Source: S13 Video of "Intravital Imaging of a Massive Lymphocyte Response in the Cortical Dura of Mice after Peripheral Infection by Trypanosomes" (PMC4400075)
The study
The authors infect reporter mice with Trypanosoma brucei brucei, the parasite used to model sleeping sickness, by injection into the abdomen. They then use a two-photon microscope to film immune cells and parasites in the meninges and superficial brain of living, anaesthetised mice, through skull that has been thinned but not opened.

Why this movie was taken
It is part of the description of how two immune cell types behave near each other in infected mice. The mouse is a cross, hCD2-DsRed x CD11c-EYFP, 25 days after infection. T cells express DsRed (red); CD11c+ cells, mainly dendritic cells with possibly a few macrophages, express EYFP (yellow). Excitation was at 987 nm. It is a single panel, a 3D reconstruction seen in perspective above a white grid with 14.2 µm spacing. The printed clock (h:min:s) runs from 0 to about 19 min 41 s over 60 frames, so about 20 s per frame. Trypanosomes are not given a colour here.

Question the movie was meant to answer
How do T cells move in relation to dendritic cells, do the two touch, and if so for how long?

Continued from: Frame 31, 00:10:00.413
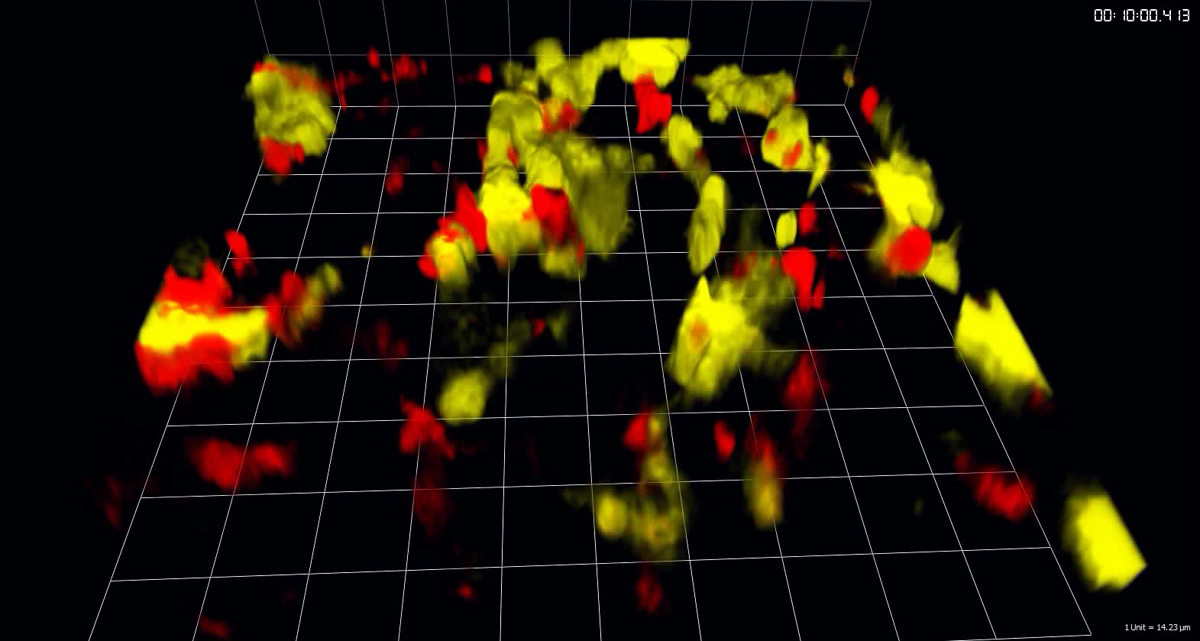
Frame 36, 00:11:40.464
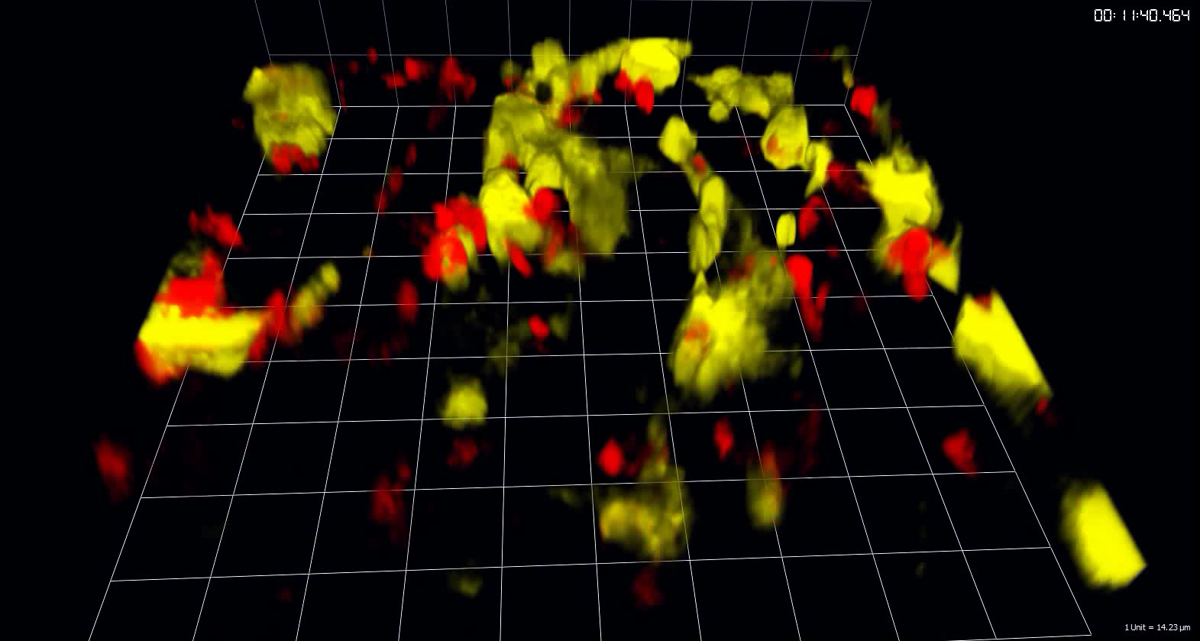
One broad contact is now shrinking while several T cells hold their places, so long and short encounters run side by side. At the left-edge CD11c+ cell, the T cell sheet over the front face recedes, leaving a corner patch by 11:40; that contact lasted about four minutes. The sheet along the rear and the T cell wedged beside it remain, the latter for the whole movie so far.

A new pairing forms at the edge of the bright cluster, where a T cell climbs onto the small CD11c+ body by 10:40 and curls around it from 11:00. The rounded T cell at the right-rear CD11c+ cell has kept its spot for over four minutes, even as a lobe stretches from it, and a T cell strand bridges two CD11c+ cells nearby. At the rear, the T cell that made contact at 8:40 stays attached and starts to slide along its partner's side.

Elsewhere, scanning continues. The T cell that passed the compact CD11c+ cell crawls off, leaving it largely unattended. At the front-centre CD11c+ cell, a T cell stretches along a process and is compact beside it by 11:40. The sideways-moving T cell reaches the edge of the imaged volume at about 20 µm/min. The patch on the central CD11c+ cell's face enlarges again, more like a T cell shifting in place than a shrinking fragment.

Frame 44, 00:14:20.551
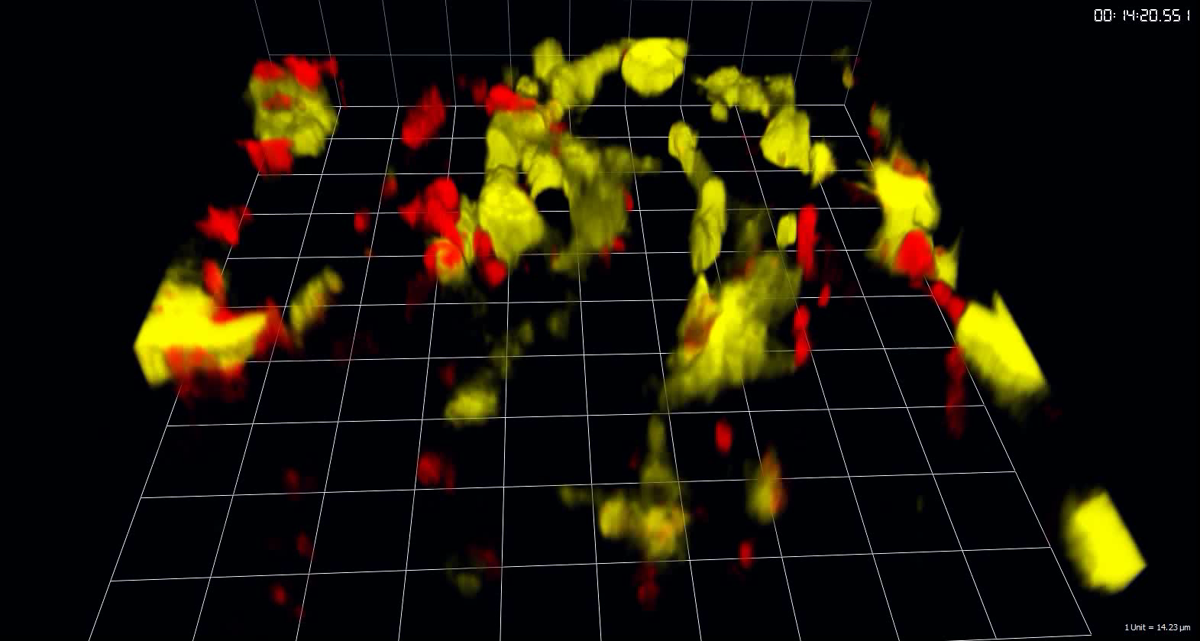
T cells now sweep over CD11c+ cells while releasing others, showing that scanning includes travel across a partner's surface. At the left-rear CD11c+ cell, a T cell patch appears on the face at 12:00, crosses to the far edge by 13:00 and probably joins T cells gathering along its top by 14:00. At the rear, the T cell attached since 8:40 slides along its partner's side and fades from view by about 13:40, a contact of roughly five minutes without arrest.

In the bright cluster, the T cell lodged between CD11c+ bodies since 9:20 is gone by 12:40, after about three minutes. T cells crowd the flank, then stretch away by 14:20, although one stays curled around the small CD11c+ body. The left-edge rear sheet clears by 13:40 and new material spreads beneath the front, yet the wedged T cell, now thinner, remains: turnover surrounds one long stay. The rounded T cell at the right-rear CD11c+ cell has held for over seven minutes, and the central face patch still persists.

The visible T cell area has fallen by more than half since the start, while CD11c+ area has barely changed. T cells probably left the imaged volume, though fading DsRed contributes. A small DsRed+ body in open tissue has stayed put throughout, so immobility alone does not prove engagement with a CD11c+ cell.

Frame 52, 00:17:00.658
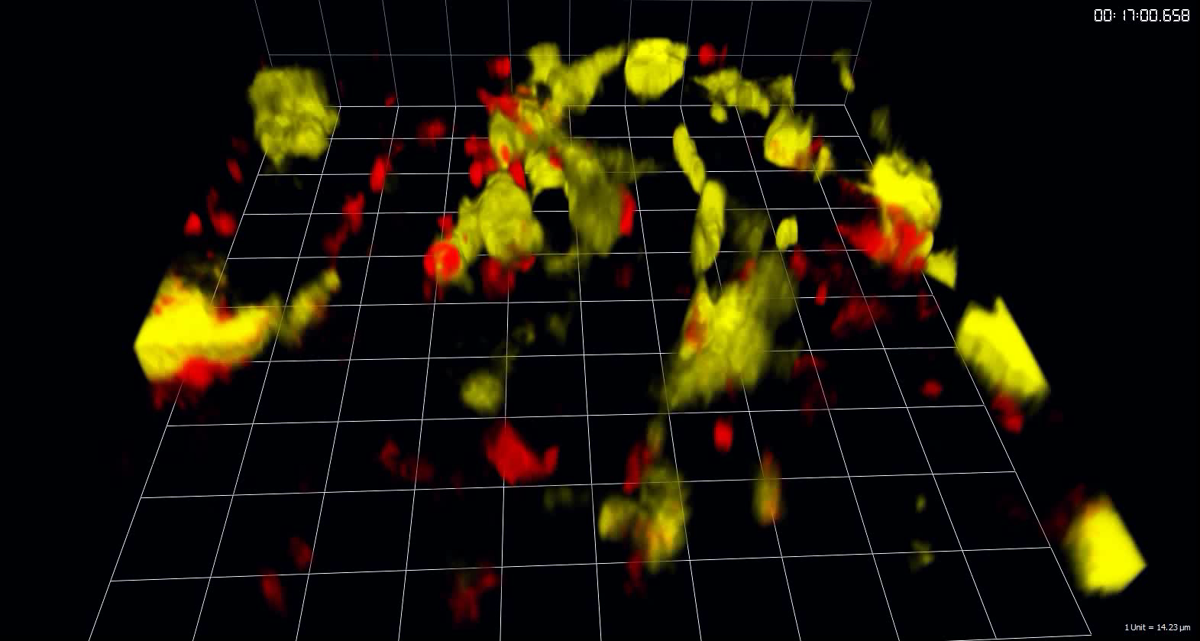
T cells now abandon one CD11c+ cell entirely, so their gathering there was temporary, with no lasting retention. At the left-rear CD11c+ cell, the T cell at the base, there for over four minutes, stretches off by 14:40 and is gone by 15:20; those along the top thin out more slowly until none is visible at 17:00. The CD11c+ body stays put, which argues that the T cells left it.

The T cell rounded against the right-rear CD11c+ cell holds until about 15:20, more than eight minutes in one spot, then spreads into several lobes, by flattening or by new arrivals. The T cell curled around the small CD11c+ body has stayed for about six minutes and the patch on the central CD11c+ cell's face for about sixteen, while the wedged left-edge T cell dwindles to a thin strip after roughly sixteen.

The crowd on the bright cluster's flank breaks into separate bodies by 15:20. Several T cells then lie in a loose line through open tissue, perhaps following a fibre or vessel, while others regroup higher on the cluster. T cells leave the large central cell's flank, while another keeps close to the front-centre CD11c+ cell from 14:40. The compact CD11c+ cell almost disappears around 16:00–16:20 and partly returns by 17:00, probably through a shift in shape or depth, since its neighbours stay visible.

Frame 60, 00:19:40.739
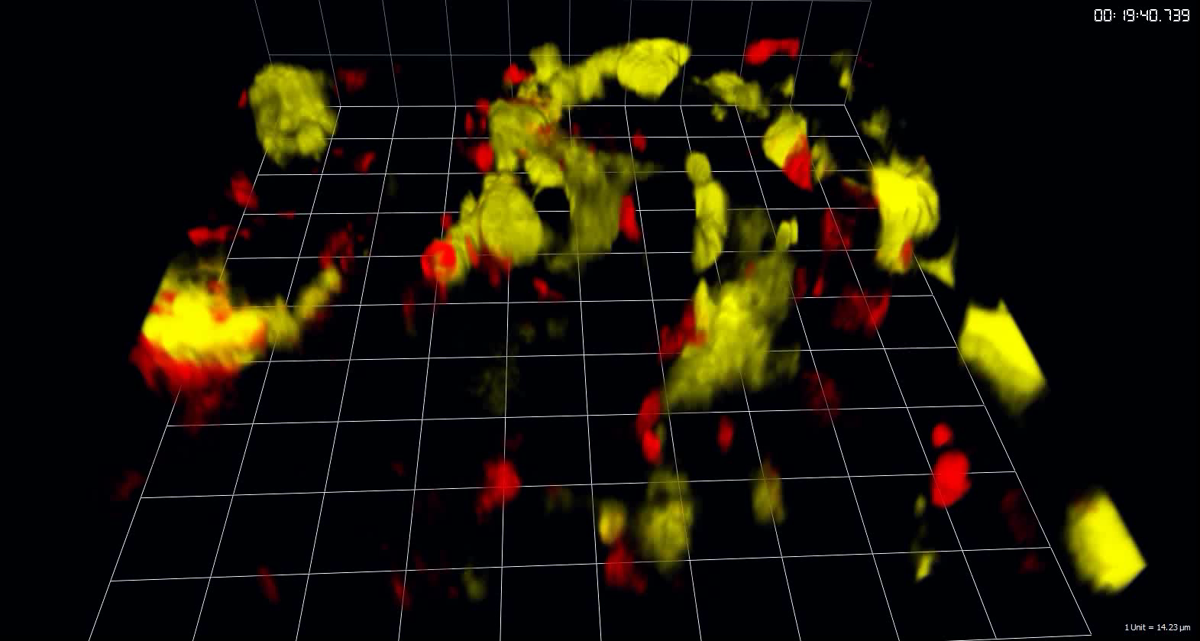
T cells continue exchanging partners to the end of the movie, so serial scanning, with a few longer stays, remains the best reading. The lobed T cell mass at the right-rear CD11c+ cell breaks up from about 17:20, with T cells strung into open tissue and only a small patch left by 19:40. A T cell meanwhile settles against the neighbouring CD11c+ cell by 19:20. T cells also gather again beneath the left-edge cell, and one touches the flank of the left-rear cell abandoned earlier at 18:20–19:00, showing that sites are revisited.

The T cell curled around the small CD11c+ body has stayed over eight minutes, perhaps held by receptor engagement or adhesion. The central face patch is traceable to about 18:00, some seventeen minutes after it first stood out as a rounded patch; a T cell arriving along that flank by 18:20 then hides whether it persists.

The compact CD11c+ cell, which had already faded and partly returned, nearly vanishes again after 19:00, probably leaving the imaged depth or flattening, so not all CD11c+ cells hold still. Even the immobile DsRed+ body in open tissue dims in the last minutes, so some late losses of T cell signal may reflect imaging conditions or bleaching. These contacts remain apparent without antigen or signalling readouts.

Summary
In these infected meninges, T cells crawl among CD11c+ cells that mostly hold position, so T cell movement drives most partner exchange. T cells arrive with a stretched leading end, spread or slide over a CD11c+ body, then usually detach. One rear T cell leaves the rear cluster, pauses at a small CD11c+ cell (1:40–2:40), slides along an elongated one and reaches the large central one by 5:20; by 6:20 the T cells along that flank have pulled away. Near 10:00 a T cell passes a compact CD11c+ cell after an apparent touch of under a minute, while another crosses open tissue at roughly 20 µm/min. T cells sweep over the left-rear CD11c+ cell around 12:00–14:00 and leave it by 17:00. A minority stay: at the left edge, one T cell stays wedged for about sixteen minutes while others come and go around it. CD11c+ cells change shape, and the compact one fades, partly returns and nearly vanishes at the end. Visible T cell area falls by more than half in the first 13 minutes while CD11c+ area barely changes, probably because T cells leave the volume, with some fading of DsRed. The behaviour fits antigen search with occasional longer engagement, but antigen recognition was not measured.

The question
The movie answers partly. T cells move actively around nearly stationary CD11c+ cells, and the two repeatedly come into apparent contact. Durations vary: under a minute at the compact cell (9:20–10:00), one to two minutes at the front corner (about 3:00–4:20), about three minutes in the bright cluster's gap (9:20–12:40), about five minutes for a T cell sliding round a rear CD11c+ cell (8:40–13:40), over eight minutes at the right-rear cell (7:00–15:20) and on the small CD11c+ body (11:00 to the end), and about sixteen to seventeen minutes at the left-edge notch and the central face. In lymph nodes, ordinary scanning contacts last several minutes, early antigen-driven encounters 10–20 minutes and stable ones hours (PMC6579912), so the short visits look like scanning and the long stays could be either slow scanning or engagement. True membrane contact is unproven in this projection, crowded cells can be exchanged unseen, and contacts cut off by the movie's ends or volume edges give only minimum durations. A small DsRed+ body also sits still without an obvious CD11c+ neighbour, so stillness alone is not evidence of engagement.

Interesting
First, the T cell patch on the central CD11c+ cell's face lasts from about 1:00 to 18:00 while its visible size shrinks strongly by 10:00 and then partly recovers. It could be one T cell nestled into the CD11c+ cell and sinking in and out of view, successive cells at one site, or material being engulfed. The patch is clear, but my confidence in any meaning is low. Optical sections, a membrane label and a pH-sensitive or death reporter would distinguish them.

Second, some CD11c+ cells attract successive T cells, notably at the left edge, where occupants change around one long-staying cell. They may present more antigen, secrete chemokine or lie on a route. Recurrence is fairly certain and its cause is unknown. Tracking against randomised positions, with chemokine receptor or MHC blockade, would test this.

Third, T cells pass through or lodge in a persistent gap of roughly 6 µm in the bright CD11c+ cluster, and others line up through open tissue near 15:20. Vessels or fibres may organise both. I hold this loosely; labelled dextran and second-harmonic collagen imaging would show whether cells follow them.

